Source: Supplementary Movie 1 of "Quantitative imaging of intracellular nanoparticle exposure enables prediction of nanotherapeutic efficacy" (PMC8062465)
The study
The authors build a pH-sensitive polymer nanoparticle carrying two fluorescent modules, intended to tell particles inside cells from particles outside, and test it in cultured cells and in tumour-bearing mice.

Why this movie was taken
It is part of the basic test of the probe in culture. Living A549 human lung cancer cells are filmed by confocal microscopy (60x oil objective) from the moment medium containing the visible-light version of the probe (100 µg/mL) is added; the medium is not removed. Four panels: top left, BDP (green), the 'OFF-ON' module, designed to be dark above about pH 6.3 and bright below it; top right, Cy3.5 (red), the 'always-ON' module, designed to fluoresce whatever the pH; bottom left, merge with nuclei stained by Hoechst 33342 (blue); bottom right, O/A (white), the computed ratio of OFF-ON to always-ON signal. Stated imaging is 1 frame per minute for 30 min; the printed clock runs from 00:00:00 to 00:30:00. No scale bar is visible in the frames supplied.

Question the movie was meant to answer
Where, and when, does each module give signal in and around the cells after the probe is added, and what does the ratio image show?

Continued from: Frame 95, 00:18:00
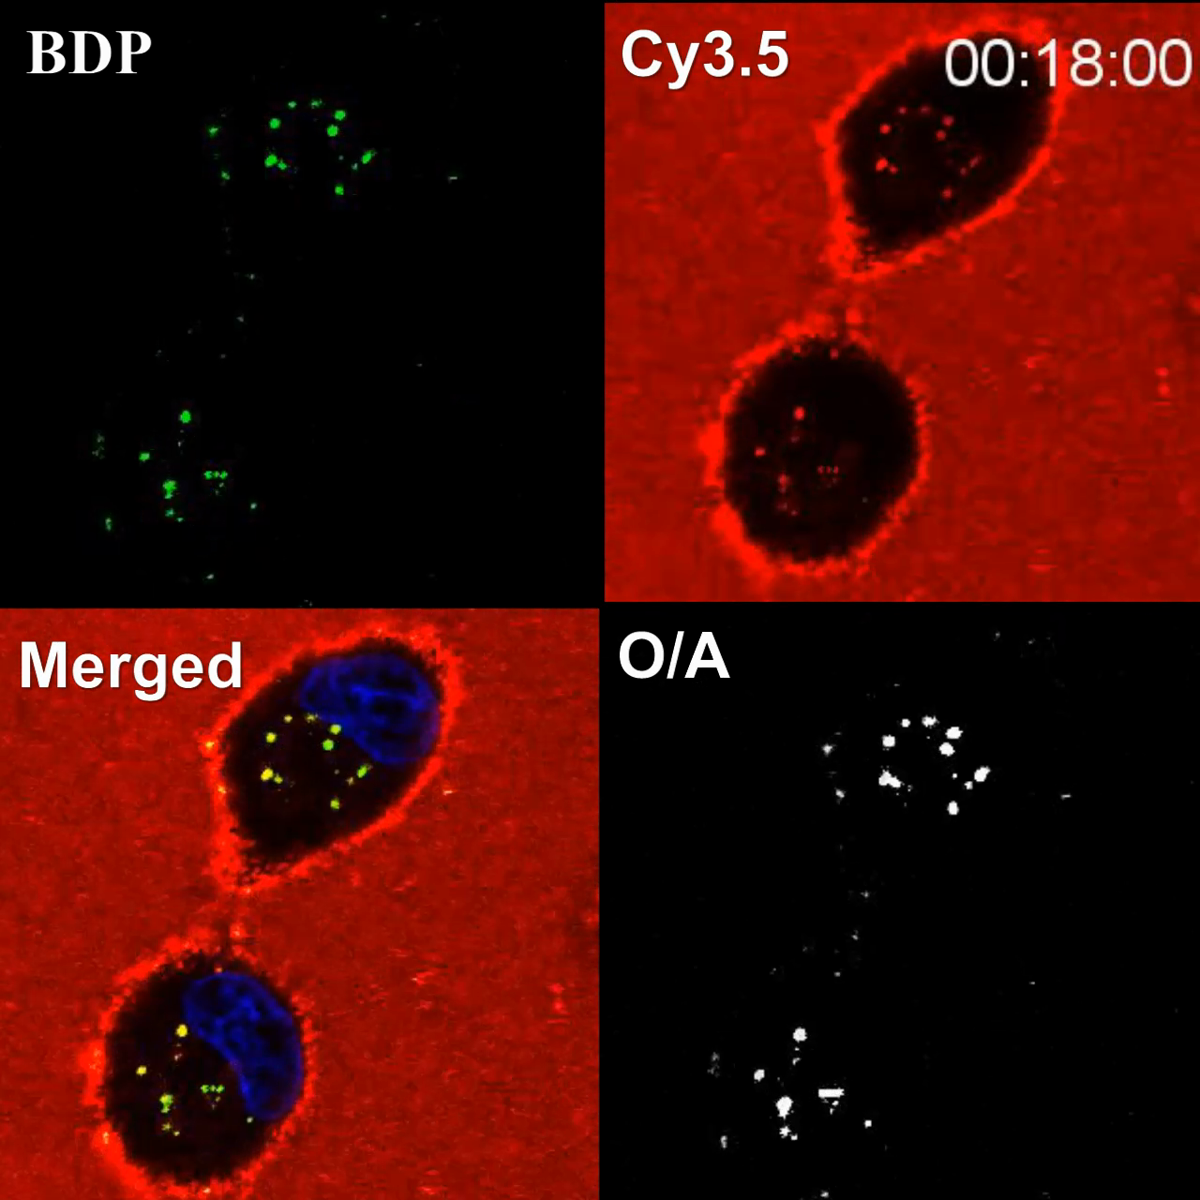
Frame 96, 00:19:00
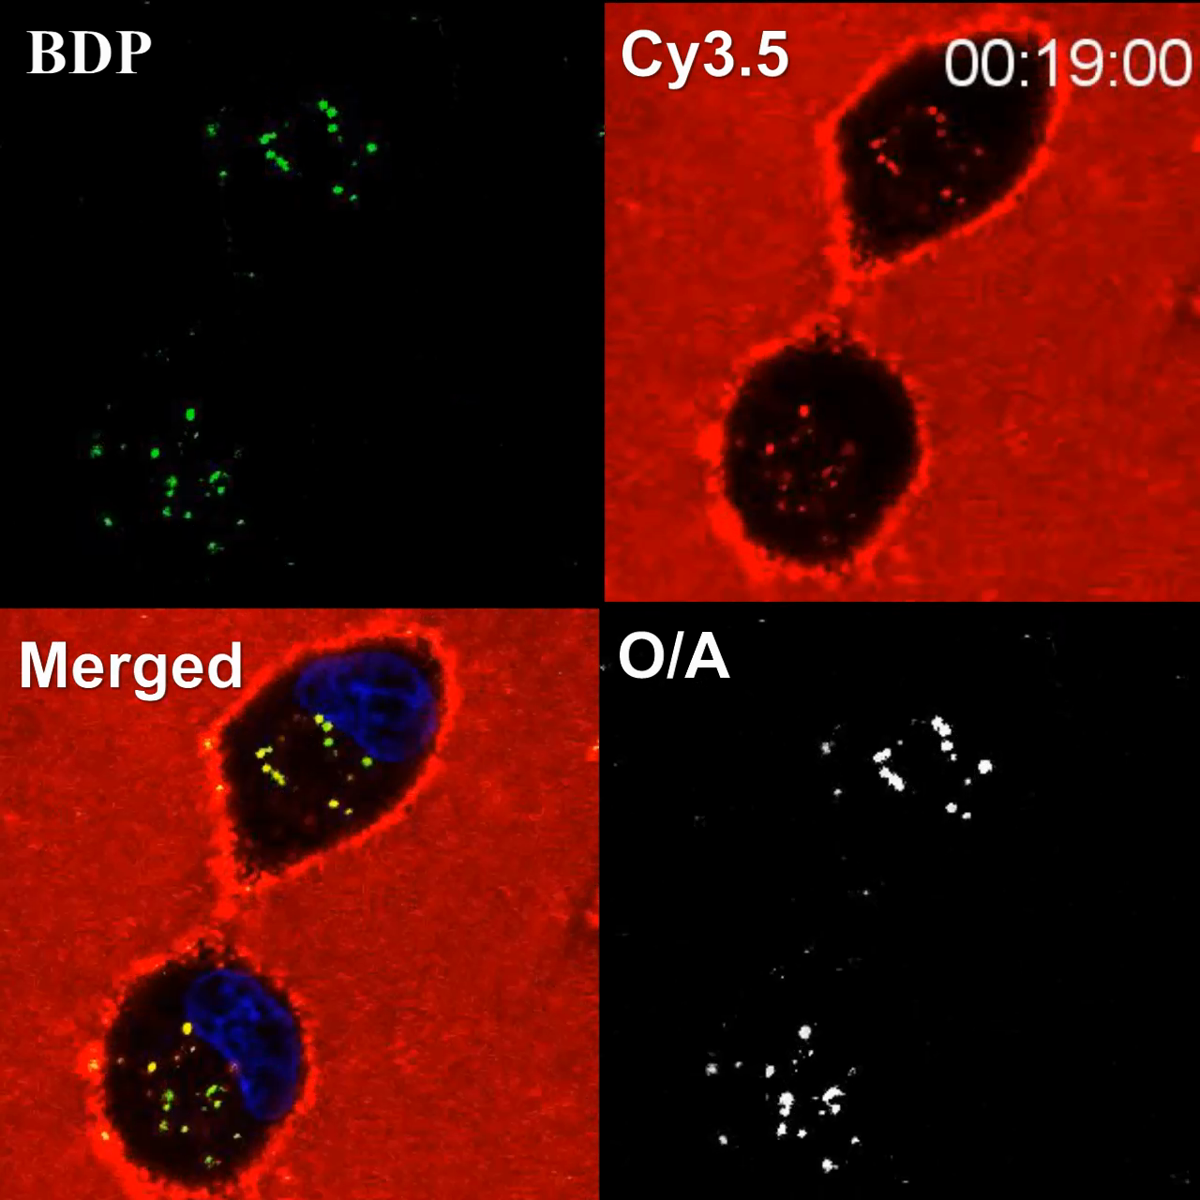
Both cells keep reshuffling their acidified endosomes within a minute. In the upper cell, the loose arc has broken into two short chains, one along the nuclear edge and one across the cytoplasm, while a few puncta hold their positions. This is probably a mix of motor-driven runs and pauses, with clustering that may precede fusion; the BDP count has not clearly risen.

The lower cell shows a modest gain in BDP puncta toward its base, with faint Cy3.5, so these carry little probe. Two brighter puncta moved only slightly. The row beside its nucleus is now an irregular clump, favouring several vesicles over one moving during the scan. Near the nuclear edge, a dim Cy3.5 spot has little BDP or O/A: a less acidified endosome, or one out of focus.

The tether between the cells now carries a continuous Cy3.5 strand, still with little BDP. BDP spots persist on both rims, one lying on a thick probe patch, again suggesting surface clusters.

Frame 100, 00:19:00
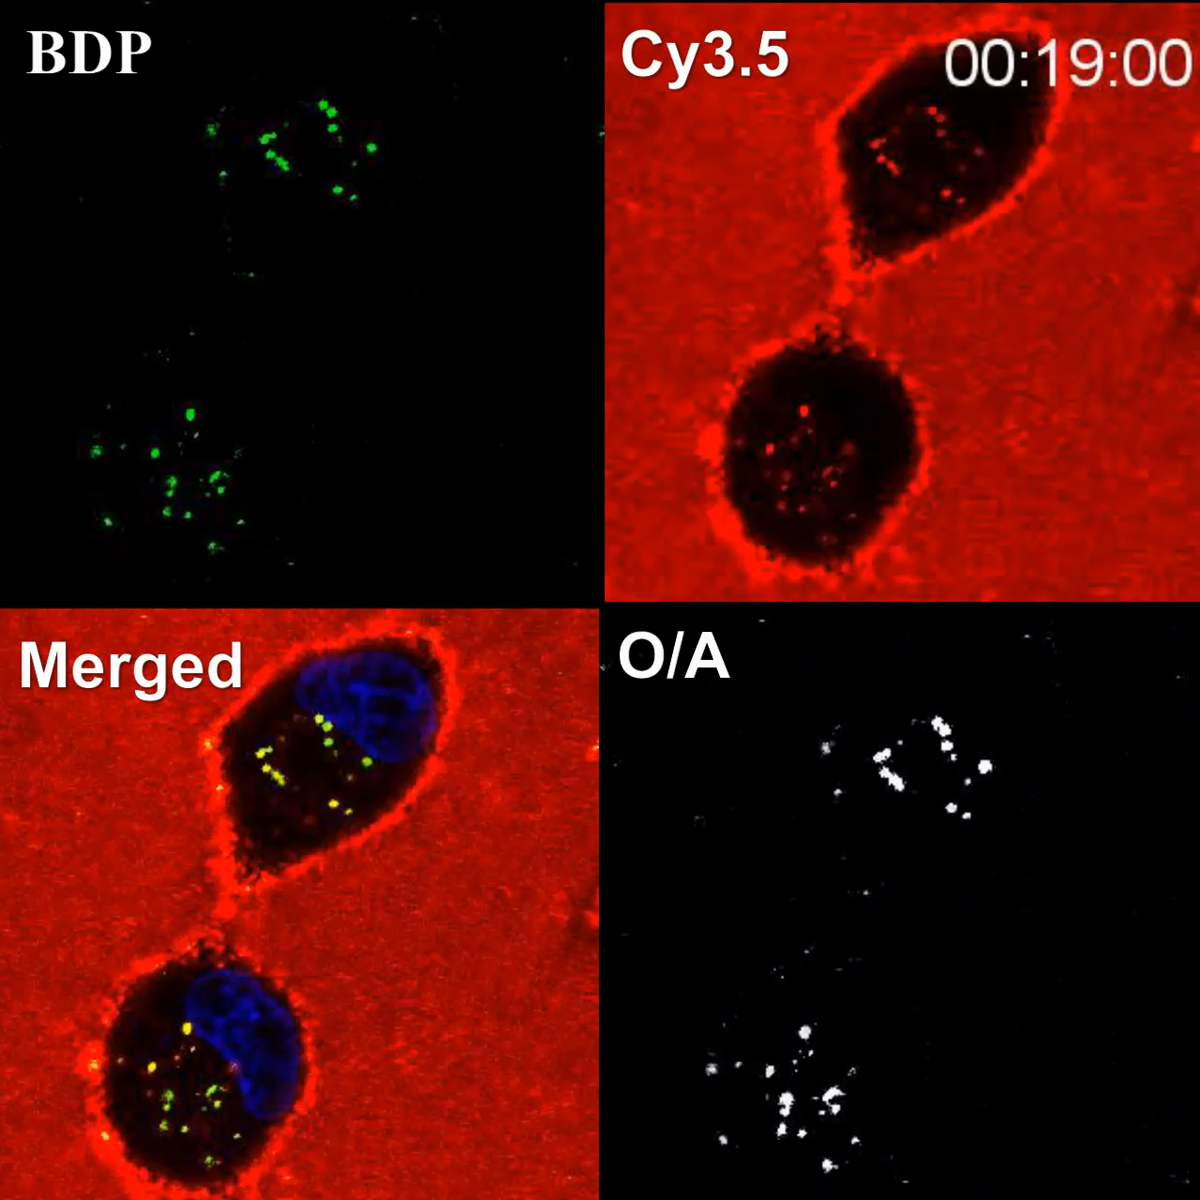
The cells have no new biological time to show here: the clock still reads 19 min and every endosome, rim spot and nuclear outline is where it was, so this is the same one-minute sample held on screen. The lack of movement says nothing about whether vesicles paused.

The held sample does show that acidified endosomes within one cell are not equivalent. In the lower cell, the two bright puncta nearer the upper part of the nucleus carry strong Cy3.5 with their BDP, whereas the clump farther toward the base has more BDP relative to Cy3.5. In the upper cell, the endosome by the lower nuclear edge is likewise BDP-rich with little Cy3.5, compared with the chain across the cytoplasm. The BDP-rich vesicles may be more acidic, but channel thresholds or vesicle movement between channel scans could also produce this difference, and the near-saturated O/A spots cannot settle it.

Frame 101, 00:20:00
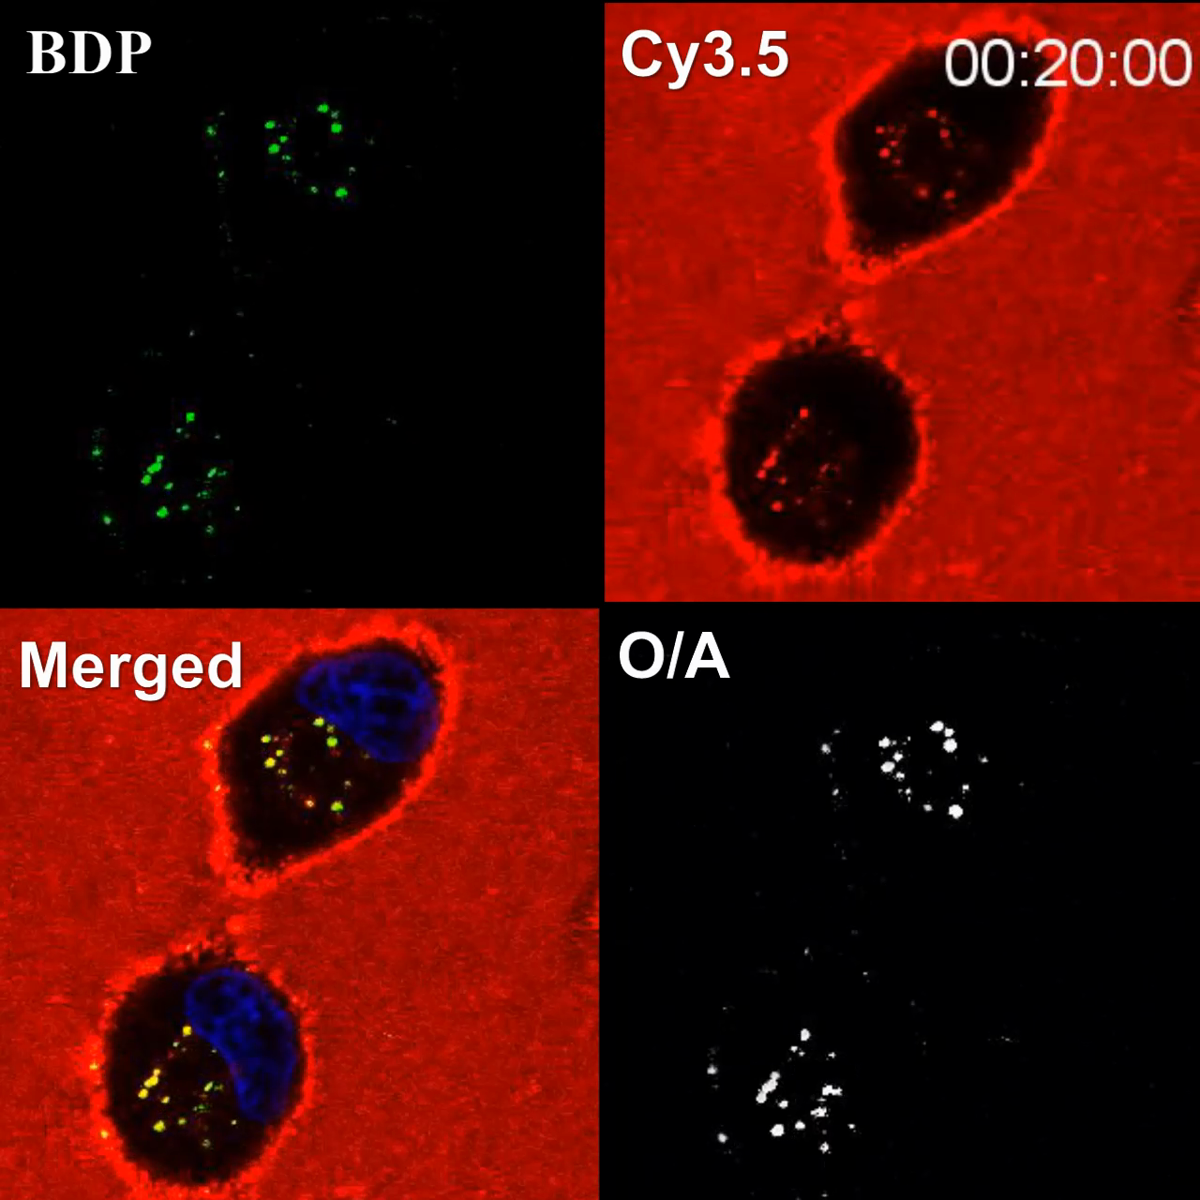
The upper cell's endosomes have dispersed again. The chain across its cytoplasm has separated into discrete puncta, so clustering there did not lead to lasting fusion, weakening my earlier suggestion. Its vesicles now ring a probe-poor area beside the nucleus, perhaps the Golgi-centrosome region, though neither is labelled. The BDP-rich endosome at the lower nuclear edge has nearly vanished, probably by moving out of the section. Near the bottom of the ring, a Cy3.5-bright punctum with weak BDP lies close to a strongly BDP-positive one, again suggesting unequal switching.

In the lower cell, strongly Cy3.5- and BDP-positive endosomes now align in a short row on the outer side, plausibly along a shared microtubule, while the bright punctum touching the nucleus barely moves.

The Cy3.5 strand between the cells is interrupted, leaving a blob near the lower cell: the tether has broken, retracted or left focus. BDP on the rims is extending beyond isolated spots: faint beads now run down the upper cell's edge on the side away from the nucleus, below the spot that has held its place since 0 min, and two spots stand on the same side of the lower cell. Probe gathered at the surface is the simplest reading.

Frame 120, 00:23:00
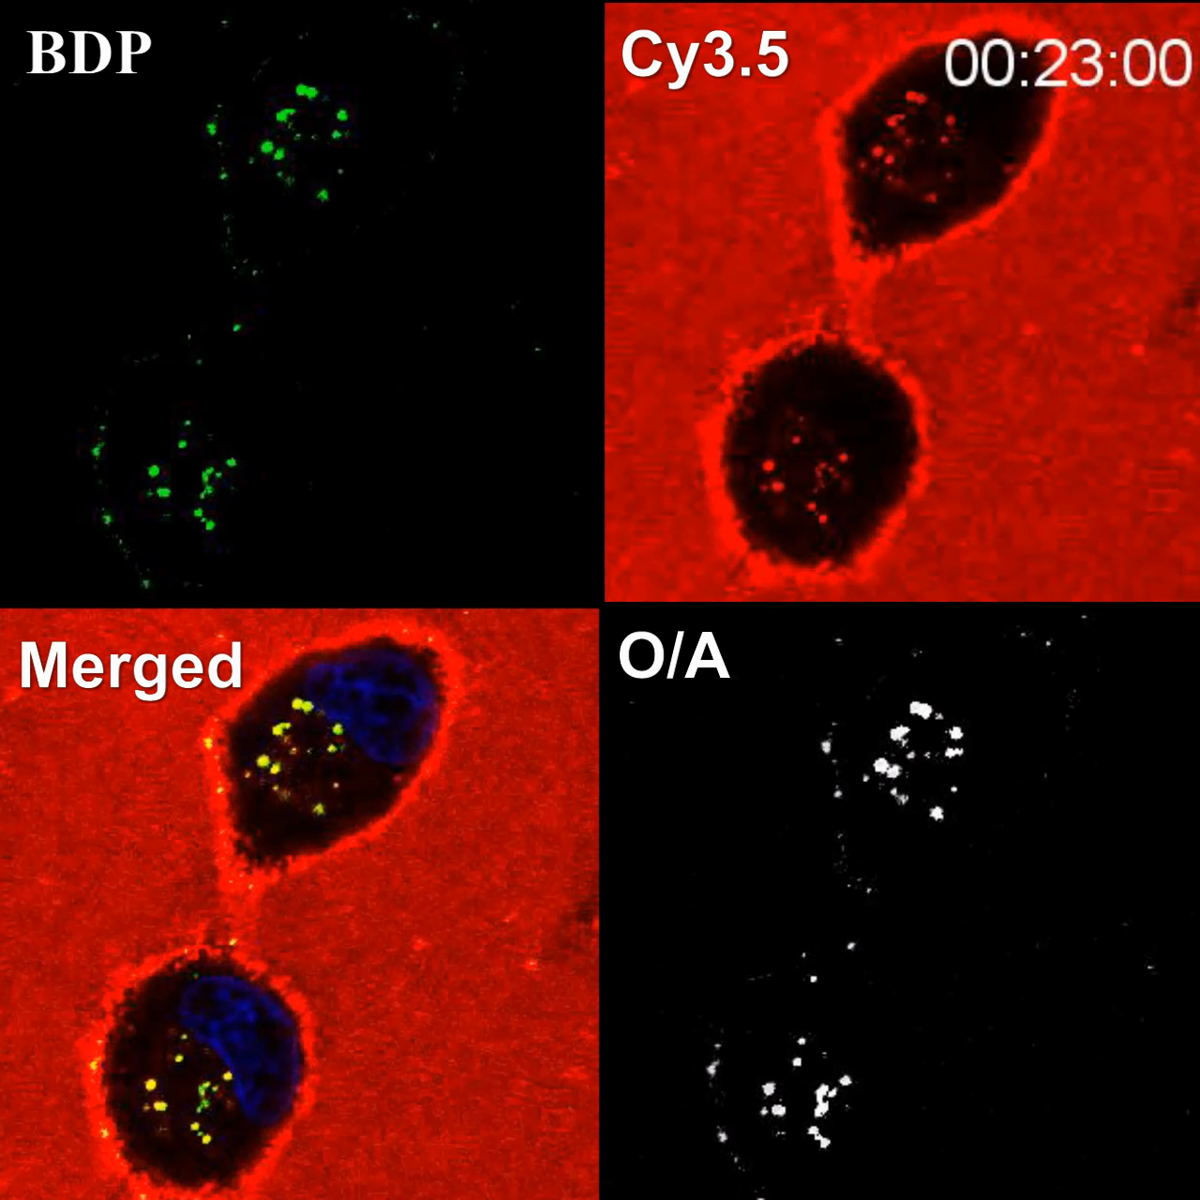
The upper cell keeps concentrating acidified, probe-loaded endosomes beside its nucleus. Its ring shifts toward the nuclear edge at 21 min, and larger BDP bodies appear there by 22 min. At 23 min the one at the nuclear edge looks like a touching pair, so docked vesicles, or fusion in progress, are both possible. More puncta now carry distinct Cy3.5, and its total BDP is up by more than a third since 20 min, consistent with continued loading, although focus may contribute.

The lower cell mainly redistributes its endosomes. Its outer row turns to a new angle but still holds three bodies in line at 21 and 22 min, as if sharing a track, and only by 23 min has it become two separate puncta. The punctum touching the nucleus has faded or left the section by then. The chain in the nuclear concavity is still BDP-rich relative to Cy3.5.

The Cy3.5 bridge between the cells is continuous again by 22 min, so the earlier gap was probably a focus effect or brief remodelling, not lasting breakage. BDP beads continue to line both cells' edges on the side away from the nucleus. A cluster outside the lower cell is BDP- and O/A-bright at 22 min and gone at 23 min, again showing that O/A is not exclusively intracellular.

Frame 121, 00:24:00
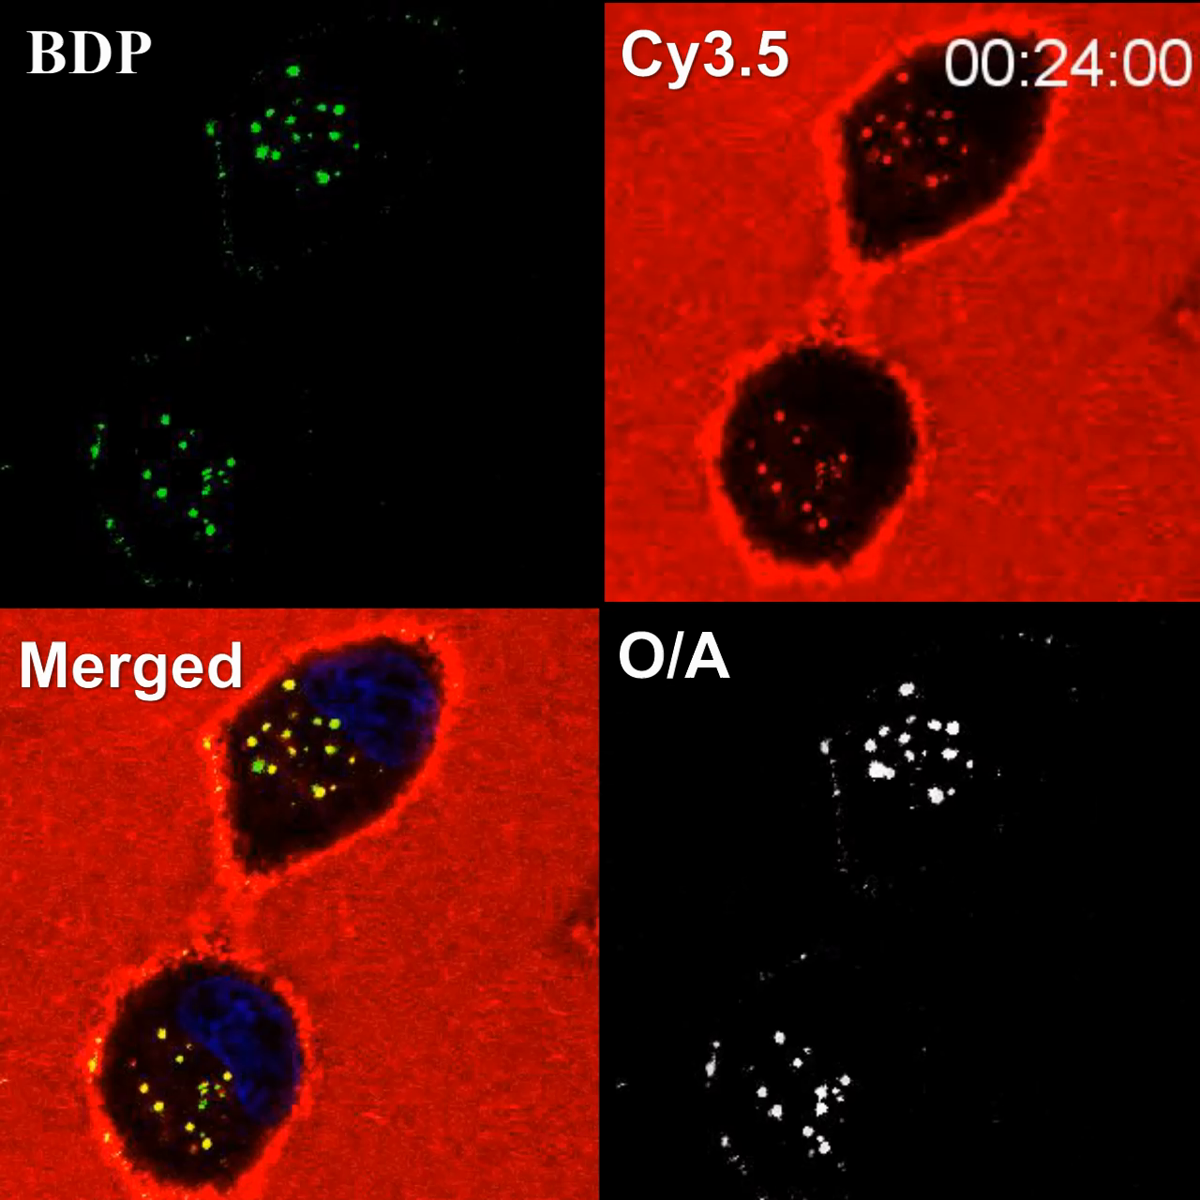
The upper cell's acidified endosomes have spread apart again. The touching pair at the nuclear edge is gone, and a single round punctum carrying Cy3.5 and BDP sits nearer the cell margin. The pair could have fused and moved, or separated, so fusion remains unproven. The rest are now mostly discrete vesicles, many with both signals. One on the side away from the nucleus is BDP-rich with little Cy3.5, where a vesicle with both lay a minute ago, so the difference may reflect movement between channel scans rather than a pH change.

In the lower cell, a bright Cy3.5- and BDP-positive punctum appears in the upper cytoplasm, probably transported or brought into focus already acidified. A nearby Cy3.5 spot has almost no BDP or O/A, fitting a vesicle not yet acidified. The chain by the nucleus has loosened into small fragments, without visible lasting fusion.

BDP at the rims strengthens in this minute. A beaded line now runs along the edge away from the nucleus in both cells, brightest as a patch on the lower cell, with only faint beads elsewhere. The Cy3.5 bridge looks frayed near the lower cell, but it has recovered before.

